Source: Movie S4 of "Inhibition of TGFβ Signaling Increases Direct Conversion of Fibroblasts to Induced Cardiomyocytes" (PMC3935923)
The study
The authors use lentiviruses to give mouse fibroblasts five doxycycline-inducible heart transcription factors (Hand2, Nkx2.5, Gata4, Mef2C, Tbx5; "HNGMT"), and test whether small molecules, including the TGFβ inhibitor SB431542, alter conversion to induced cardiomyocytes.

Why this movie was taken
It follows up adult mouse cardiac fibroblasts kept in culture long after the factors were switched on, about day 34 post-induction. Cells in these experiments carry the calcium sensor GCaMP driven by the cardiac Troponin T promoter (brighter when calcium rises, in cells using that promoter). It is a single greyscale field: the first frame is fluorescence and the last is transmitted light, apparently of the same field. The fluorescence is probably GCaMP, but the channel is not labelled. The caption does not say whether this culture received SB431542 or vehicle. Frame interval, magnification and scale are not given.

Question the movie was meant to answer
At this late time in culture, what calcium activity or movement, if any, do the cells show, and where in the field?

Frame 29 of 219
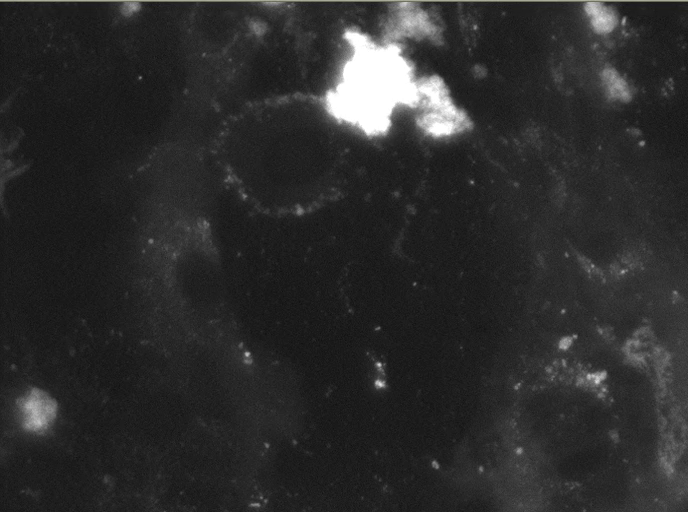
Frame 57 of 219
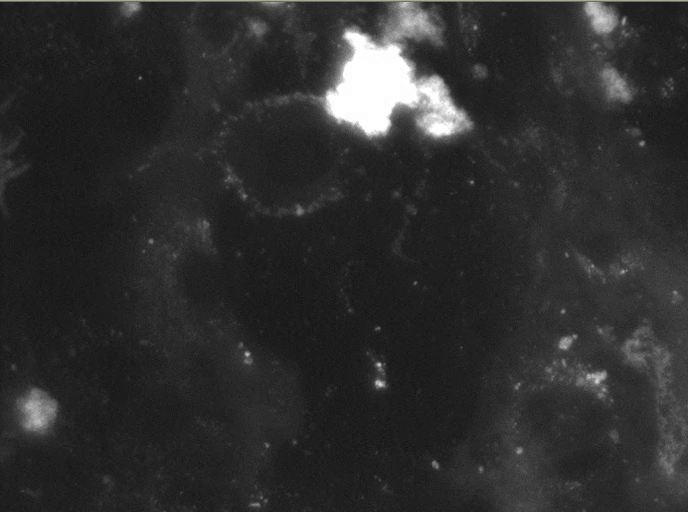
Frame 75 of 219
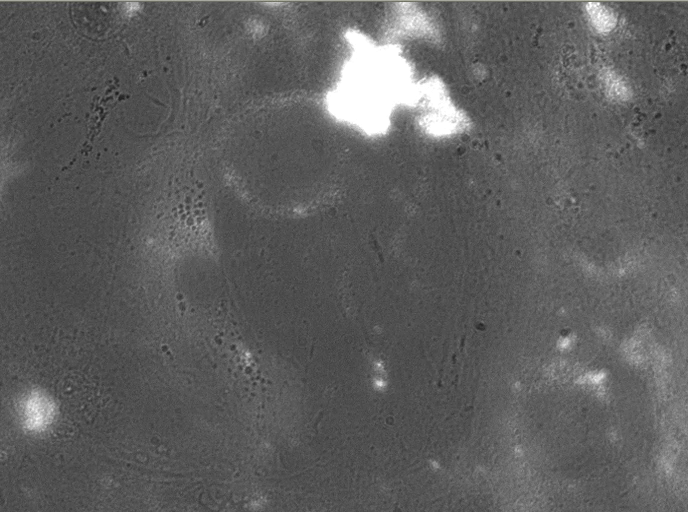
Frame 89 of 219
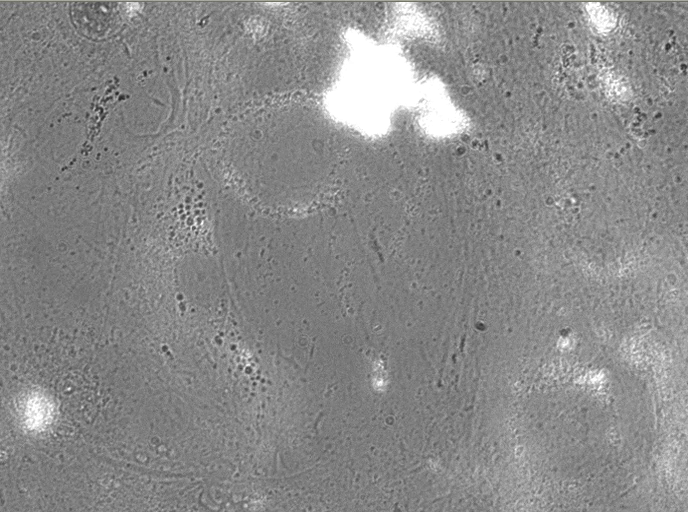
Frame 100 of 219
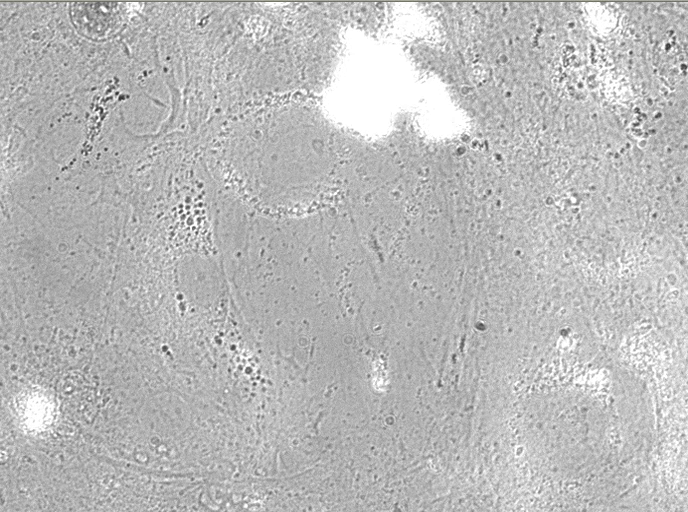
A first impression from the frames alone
A second cell fires slow waves along the same route without contracting. Seen in the frames: signal starts beside the nucleus near the field edge, passes the granule cap and reaches the tapered end over about 8 frames, at 31 to 40 and again at 104 to 111, fading over many more. No granule movement accompanies the second wave, when transmitted light would have shown it. Established knowledge: regenerative ryanodine or IP3 receptor release travels as a front. Inference: the cell may use the troponin T promoter yet retain a fibroblast-type calcium oscillator, or be a muscle-like cell with spontaneous store waves and no effective myofilaments. Calcium activity alone would then overstate functional conversion. Two events do not establish a rhythm.

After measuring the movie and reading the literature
One reprogrammed cell shows slow, nearly motionless calcium waves
In a culture shown as an example of beating converted heart cells, one cell twice lit up with a slow wave that crept along it over about 7 frames without a measurable twitch, while the neighbouring cell flashed almost all at once and did twitch.

Drug block, staining and calibrated timing, which a mechanism would need, are absent. What follows concerns one cell, two waves, one movie.

A converted heart cell should flash and twitch together. The left cell does: fluorescence rises nearly at once (onset spread 0.7-2.7 frames over three beats), about every 8 frames, and its granules shift up to 0.68 px in transmitted light.

The lower-right cell differs. In 2 of 2 events, 72 frames apart, a front enters at the lower field edge, passes round the nuclear oval, crosses the granule cap and reaches the taper. Onset spread is 7.1 frames both times and the onset maps agree at r=0.83. Wave 1 precedes the lamp ramp and is unsaturated. The origin is probably outside the field, not beside the nucleus.

Does it contract? The first reader relied on still granules in wave 2, but these are clipped at the crest. Wave 1 supplies the missing test: granule-cap displacement is at most 0.070 px during it, against 0.560 in the left granules, with a 0.3 px injected shift recovered. In wave 2 the nuclear interior stays within 0.08 px and the rim within 0.13, against 0.49 on the left. Some values go the other way: 0.254 px in the nuclear interior at frame 35 and 0.250 in a right-edge granule column at frame 45, both above their quiet maxima, and slightly raised taper motion. A very weak twitch is therefore not excluded. In 78 later frames the granules move at most 0.045 px, but calcium cannot be seen then.

No comparable front appeared in the 2 testable other movies.

My reading, about 65%, is a store-release wave in an incompletely converted cell without effective contraction. Propagation and near-stillness are seen; stores, receptor and identity are inferred. A fibroblast-type IP3 oscillator, a muscle-like ryanodine wave and an out-of-field trigger all remain open.

The paper cites this movie only as beating to day 34 and counts GCaMP-active cells; Figs 1, 4, S4 and S5 do not plot day-34 calcium. Oscillations without contraction are already published for reprogrammed fibroblasts, some with a troponin T-GCaMP3 reporter (PMC3660533). What remains new is the contrast within one field: a flashing count would include this cell, although it shows no clear beat. How often that happens cannot be said from one cell. A longer, unsaturated film with sarcomere staining and ryanodine, IP3-receptor and nifedipine block would decide.

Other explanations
(a) Muscle-like cell with a ryanodine wave and sarcomeres, contracting weakly or isometrically: 20%. For: cardiac promoter, steep upstroke, the 0.25 px interior value at frame 35. Against: granule cap still in wave 1, interior no more than 0.08 px in wave 2. 
(b) Contraction hidden in clipped pixels: 3%. For: cap blind at 109-115. Against: the same cap is unsaturated and still in wave 1. 
(c) Wave triggered by an out-of-field neighbour: about 10% as trigger, compatible with the main explanation. For: first rise at the bottom edge, faint upper lobe last. Against: no source visible. 
(d) Driven by the left cell: under 5%; it beats about every 8 frames, the right cell fires 72 apart. 
(e) Artefact of lamp ramp, focus or display: under 2%; wave 1 precedes the ramp, is local and unsaturated, and shares its route with wave 2.

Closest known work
Nearest: PMC3660533 (opened, passages). Same: fibroblasts reprogrammed with cardiac factors, some with TNNT2-GCaMP3; oscillations without contraction; slower 'intracellular calcium waves' with some factor sets; stores inferred from depolarised potential. Differs: embryonic fibroblasts, other factors, no contracting cells. Left as new: a repeated same-route front in one day-34 adult-fibroblast cell beside a beating one. 
PMC6956282 (opened, passages): cultured human cardiac fibroblasts oscillate through IP3 receptors, insensitive to ryanodine, caffeine and nifedipine; unreprogrammed. 
PMC5059139 (search abstract only): asynchronous oscillations precede beating in mouse embryos. 
PMC3935923 (source, opened): notes that in earlier work only a fraction of reporter-positive cells had calcium activity. 
PMC2919844 (tried, not available).

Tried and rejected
Lamp-ramp or contrast artefact: rejected. Coupling to left beats: rejected by timing. Strict-mask granule tracking in wave 2: unusable through clipping; replaced by per-frame masks and by unsaturated wave 1. 'Left low' in fluorescence was unusable (injected shift recovered as 0.16-1.22). Moving tiles at (585,205) and (405,270): uncorrelated with left beats, probably jittering particles (inference). Rhythm: rejected, two events. Physical speed not attempted.

